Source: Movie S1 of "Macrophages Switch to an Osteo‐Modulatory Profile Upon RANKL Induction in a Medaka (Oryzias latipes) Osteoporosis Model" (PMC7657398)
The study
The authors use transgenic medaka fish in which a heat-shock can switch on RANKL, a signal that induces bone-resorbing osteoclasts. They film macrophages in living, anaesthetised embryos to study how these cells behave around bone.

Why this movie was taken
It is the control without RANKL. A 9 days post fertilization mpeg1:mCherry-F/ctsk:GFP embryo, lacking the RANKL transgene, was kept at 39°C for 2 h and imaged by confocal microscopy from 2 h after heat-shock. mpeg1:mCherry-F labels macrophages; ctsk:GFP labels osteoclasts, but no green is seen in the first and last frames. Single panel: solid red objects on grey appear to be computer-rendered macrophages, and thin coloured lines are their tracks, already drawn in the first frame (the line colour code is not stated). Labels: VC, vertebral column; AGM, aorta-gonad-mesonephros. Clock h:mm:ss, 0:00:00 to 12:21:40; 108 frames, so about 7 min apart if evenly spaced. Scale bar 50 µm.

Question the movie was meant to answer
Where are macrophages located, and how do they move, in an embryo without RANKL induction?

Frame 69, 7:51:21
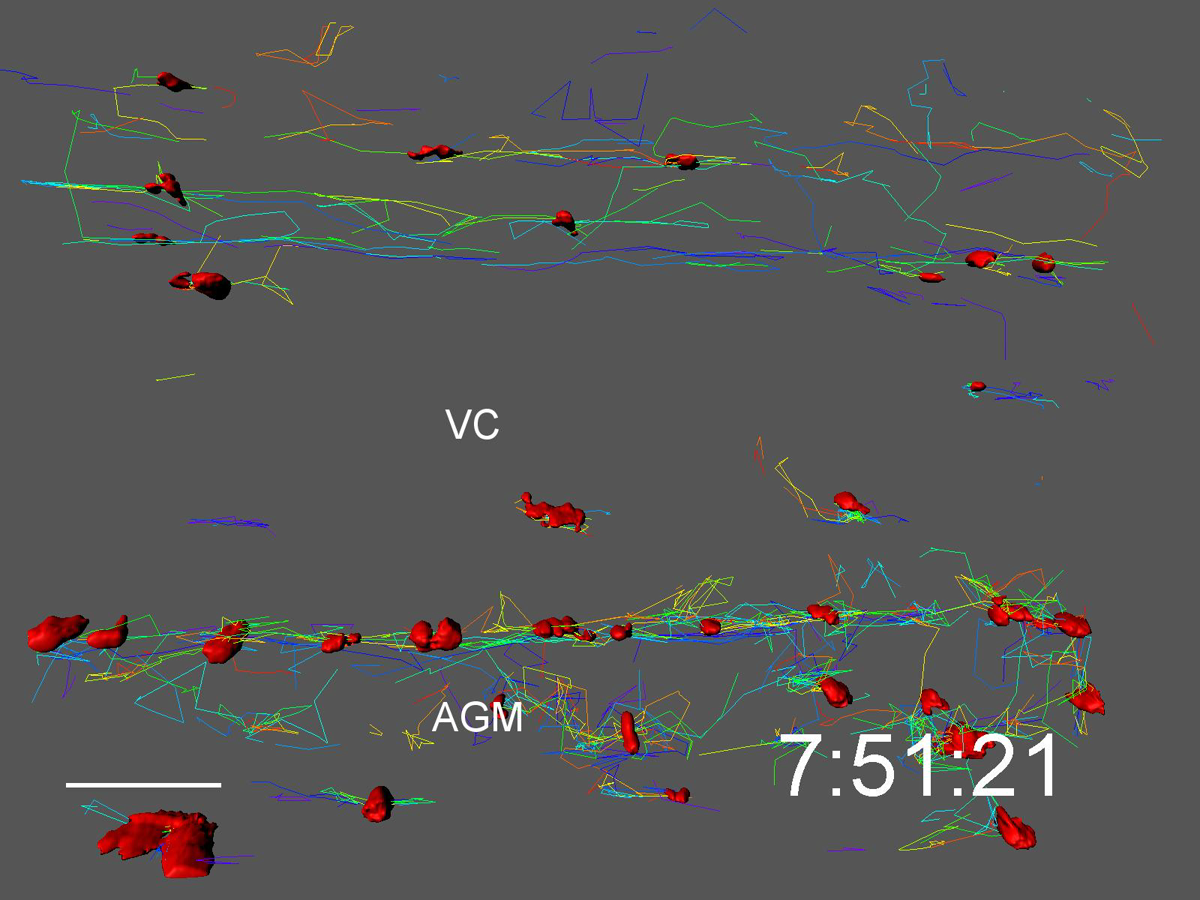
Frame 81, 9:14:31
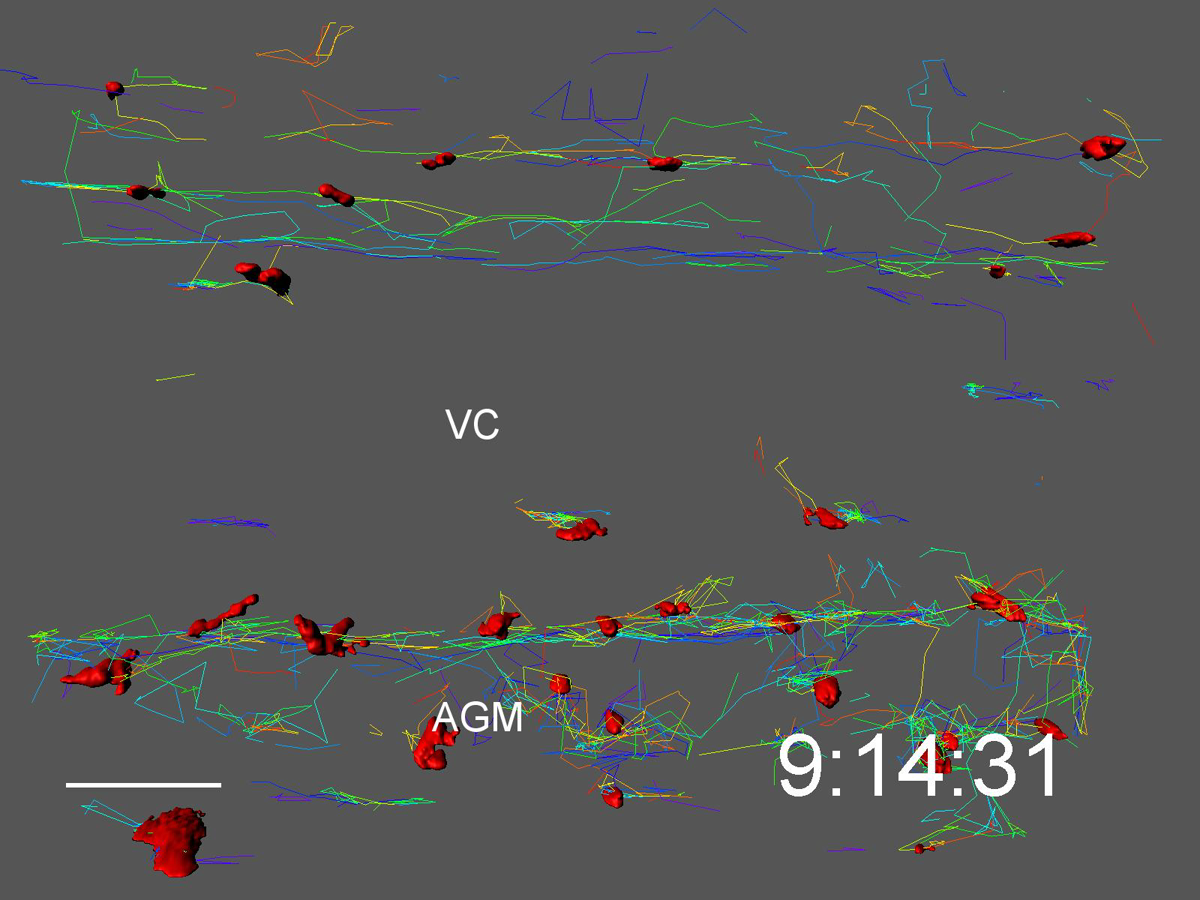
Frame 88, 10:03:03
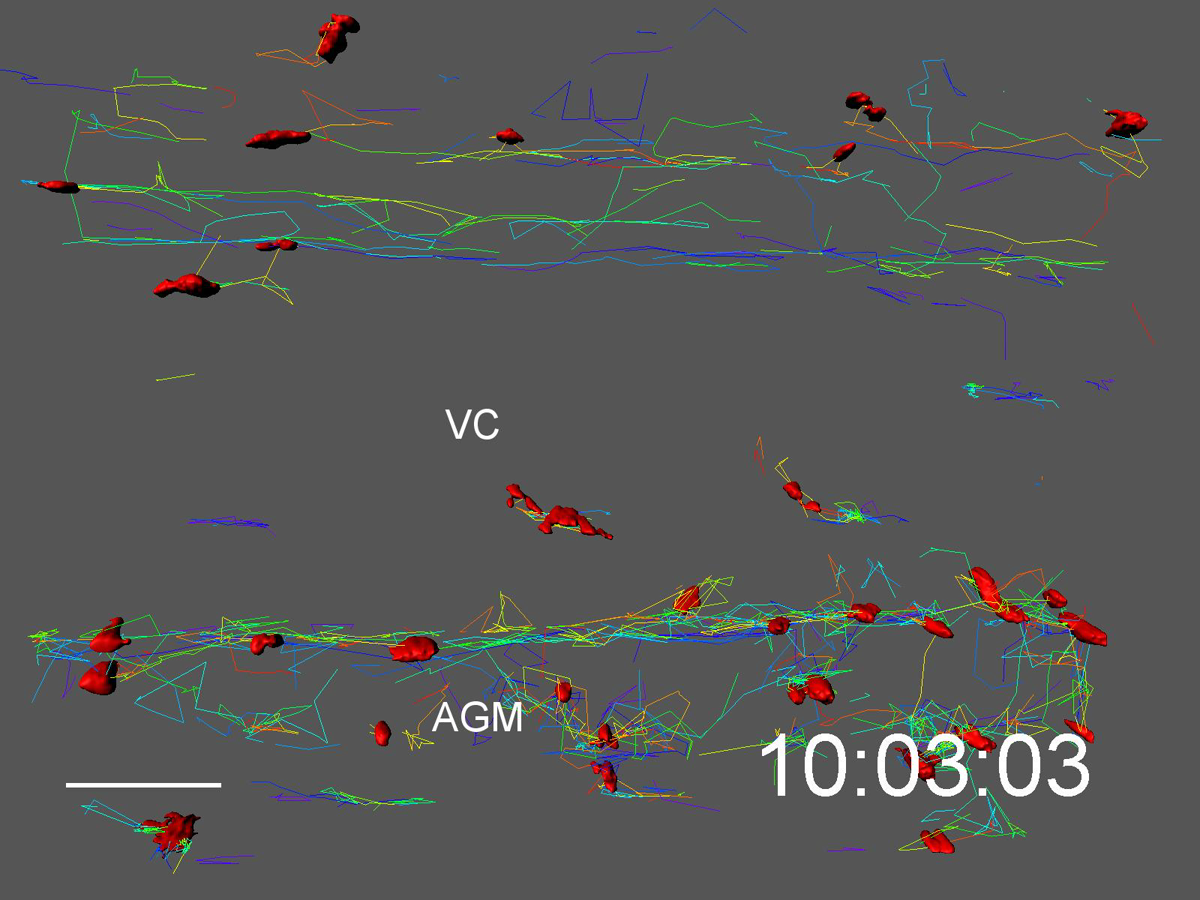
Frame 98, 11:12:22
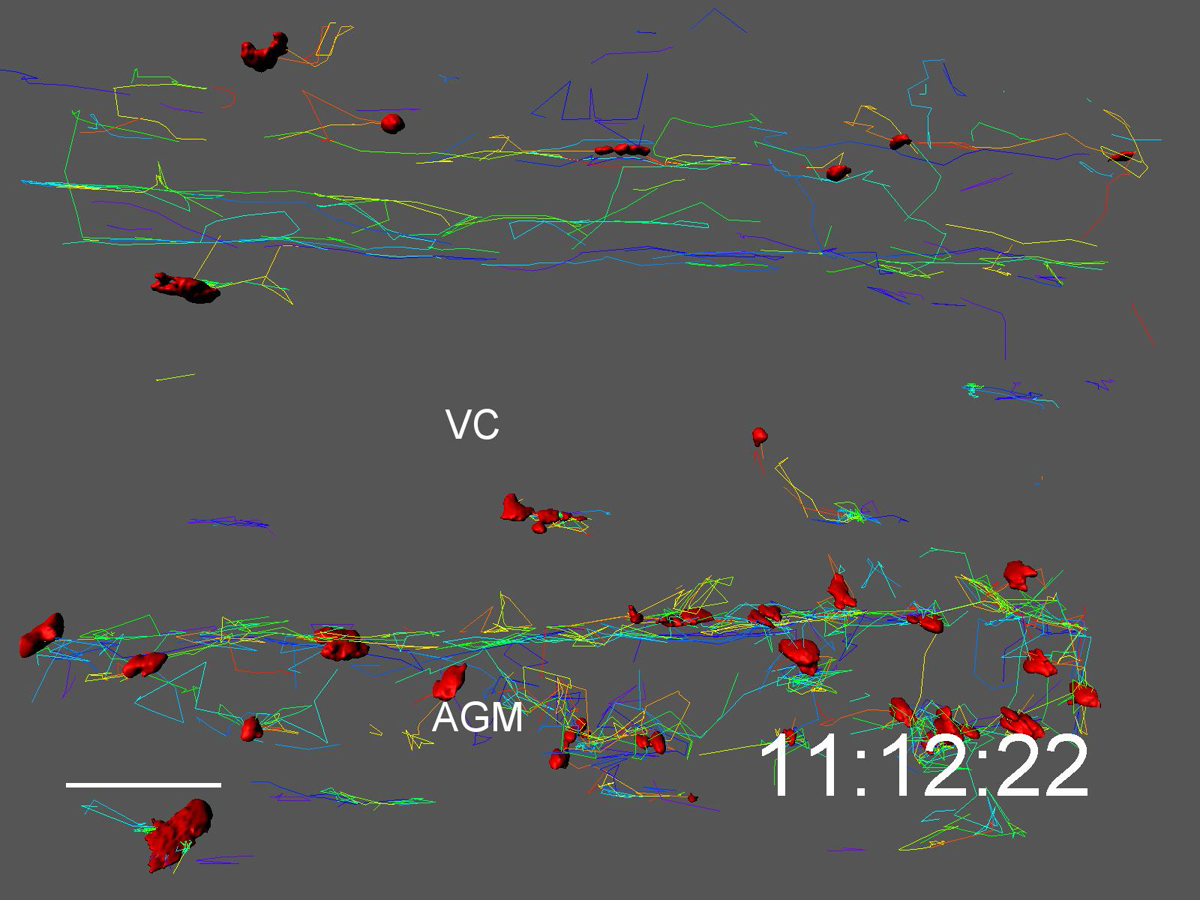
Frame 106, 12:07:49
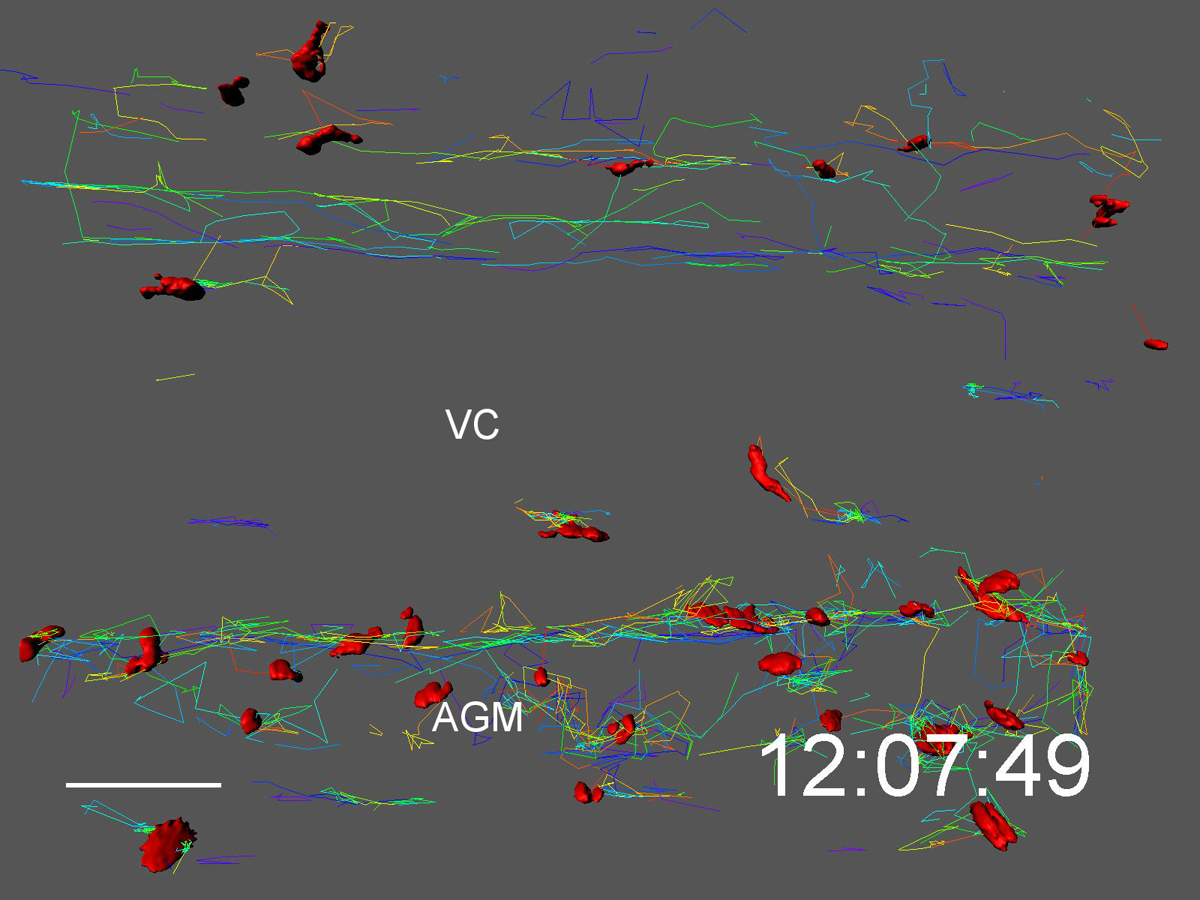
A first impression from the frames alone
One marginal macrophage makes repeated, deeper out-and-back sorties over the column along almost the same path, without RANKL induction. Seen in frames: this site is occupied for most of 9 hours with only local probing and one short columnward move near frames 68-69. The macrophage then goes out over the column around frames 83-88, again around frames 97-101, and a third time at frames 106-108. The farthest visible points are near frames 86, 98 and 106, so sorties recur roughly every 55-85 min. The tracks nearly overlie one another and the later ones reach farther. Established: macrophages often follow vessels, nerves and matrix edges, and can revisit a focal source of signal. Inference: a fixed guide crosses the column here (perhaps an intersegmental vessel, a vertebral boundary or an osteoblast row), or a local cue strengthens late. It could be a baseline form of the bone visits that RANKL would amplify. Limits: probably one cell in one embryo, depth is projected, and phototoxicity or late heat effects are possible.

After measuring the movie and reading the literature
A resting macrophage starts making repeated trips
In one control fish embryo without the bone-loss signal, one immune cell that stayed near the lower edge of the backbone for nine hours then left and came back twice, and left a third time as filming ended, each time in nearly the same direction.

What could not be tested comes first. This is one cell in one embryo, seen in a rendered projection with no depth, bone or vessel signal. There is no second control movie, and no chance model of path overlap was run. The behaviour is seen; its cause is not.

The embryo is a heat-shocked control without the RANKL transgene, filmed for 12 h. The cell sits at the lower edge of the vertebral column for nine hours, sliding along the edge but not climbing over the column; its median distance from home is 2.5 µm. It then goes up and to the left three times: to 28 µm (frames 82-89), 38 µm (96-101) and 36 µm (105-108). It returns from the first two and is still out when the film ends. Of 14 late far frames, 13 lie in one 25-degree sector. Of 18 compared points, 14 lie within 3.1 µm of an earlier path.

Other measurements weaken the idea of one fixed route. Swept areas overlap only 0.16-0.34, the path shifts sideways from trip to trip, and the second outward path has few points. The home is empty during all three trips, so one cell is likely, but a cell from the ventral strip comes near at frame 99 and the drawn track is broken. The first reader was right on the trips and wrong on steady deepening: the third is not deeper than the second.

Only 1 of 3 marginal sites shows this. The neighbour stays within about 15 µm and the left site empties early. In 1 of 3 other movies opened, a ventral-edge cell under RANKL makes one similar trip, but up and to the right, before it appears to divide. None shows repeated trips by one identified cell.

The best account is ordinary macrophage patrolling with a late change in range. A guiding surface is possible. Late imaging effects remain possible: more cells enter the gap below the column late, although that also happened early, the dorsal cells do not speed up and the strip slows.

The paper says macrophages 'actively patrolled' here, and Supplementary Fig. S1A plots what appear to be the same tracks, without describing this cell. The nearest paper opened reports microglia patrolling the uninjured zebrafish spinal cord. What is left as new is a long home stay followed by three trips in nearly one direction at a fish vertebra. My nine searches found no report of that, but they were limited. I judge it a real single-cell example of a known behaviour, of modest interest.

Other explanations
These overlap and need not sum to one.
(1) Persistent random movement in a confined space, overlap without a special guide: about 0.35. For: 3 events, 1 cell, low IoU, shifting paths, no chance model. Against: 13 of 14 far frames in one sector.
(2) Late imaging or heat effect as a contributor: about 0.25. For: all 3 sorties are after 9 h; gap occupancy is 0.67 and 0.89 in the last two sixths. Against: it was also 0.56 in the second sixth (0.11, 0.56, 0.33, 0.17, 0.67, 0.89); dorsal turnover does not rise and strip turnover falls to 0.67; the neighbour does not change.
(3) Late focal cue at the tip, such as a dying cell: about 0.15. For: return to a similar end region. Against: no retained cargo seen, end points differ. Not testable here.
(4) More than one cell: about 0.1. For: a strip cell comes near at frame 99, broken track, two-lobed frames. Against: home empties in all 3 sorties.
(5) Drift or rendering artefact: about 0.03. Against: still neighbour and strip.
(6) Baseline form of RANKL-driven bone visits: not testable without depth and bone signal.

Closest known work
Nearest, PMC4553390 (opened, passages): in uninjured zebrafish spinal cord about 30% of microglia patrol up and down at 1.5 µm/min on average. Same: patrol without injury; here single steps reach 2.8 µm/min. Different: tissue; no fixed home or path reuse in the passages read. Left as new: one cell with a 9 h home at the vertebral margin followed by three trips in nearly one direction.
PMC7657398 (source, opened): same movie; patrolling stated and tracks plotted, not this behaviour.
PMC6413720 (opened, passages): peripheral zebrafish macrophages are faster than haematopoietic-tissue ones in steady state; no home-and-return in the passages.
PMC4521583 (opened, passages): mouse lung mononuclear cells go 'backwards and forwards' in steady state; other organ and cell type.
PMC12193801 (opened, passages): mouse peritoneal resident macrophages stay in place and sample with protrusions; like the first 9 h only.
PMC8115330 and PMC4770141: search hits, not opened.

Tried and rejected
Drift or display jump: rejected. Progressive deepening: rejected, sortie 3 is not deeper than 2. Periodicity: not claimable from three events. Same behaviour at the other two marginal sites: neighbour shows none, left site empties after frame 28. Several cells: disfavoured, not excluded. General late rise in motility: not uniform, but gap occupancy is highest late. Upper-left site: 13 frames beyond 15 µm at 47-48, 76-80 and 82-87, but the frame 76-80 entries mix in a second object at mid-column and occupancy was 34 frames, so not counted; it is not proof that other sites lack such trips. Repeat in S2: one trip only before identity is lost.

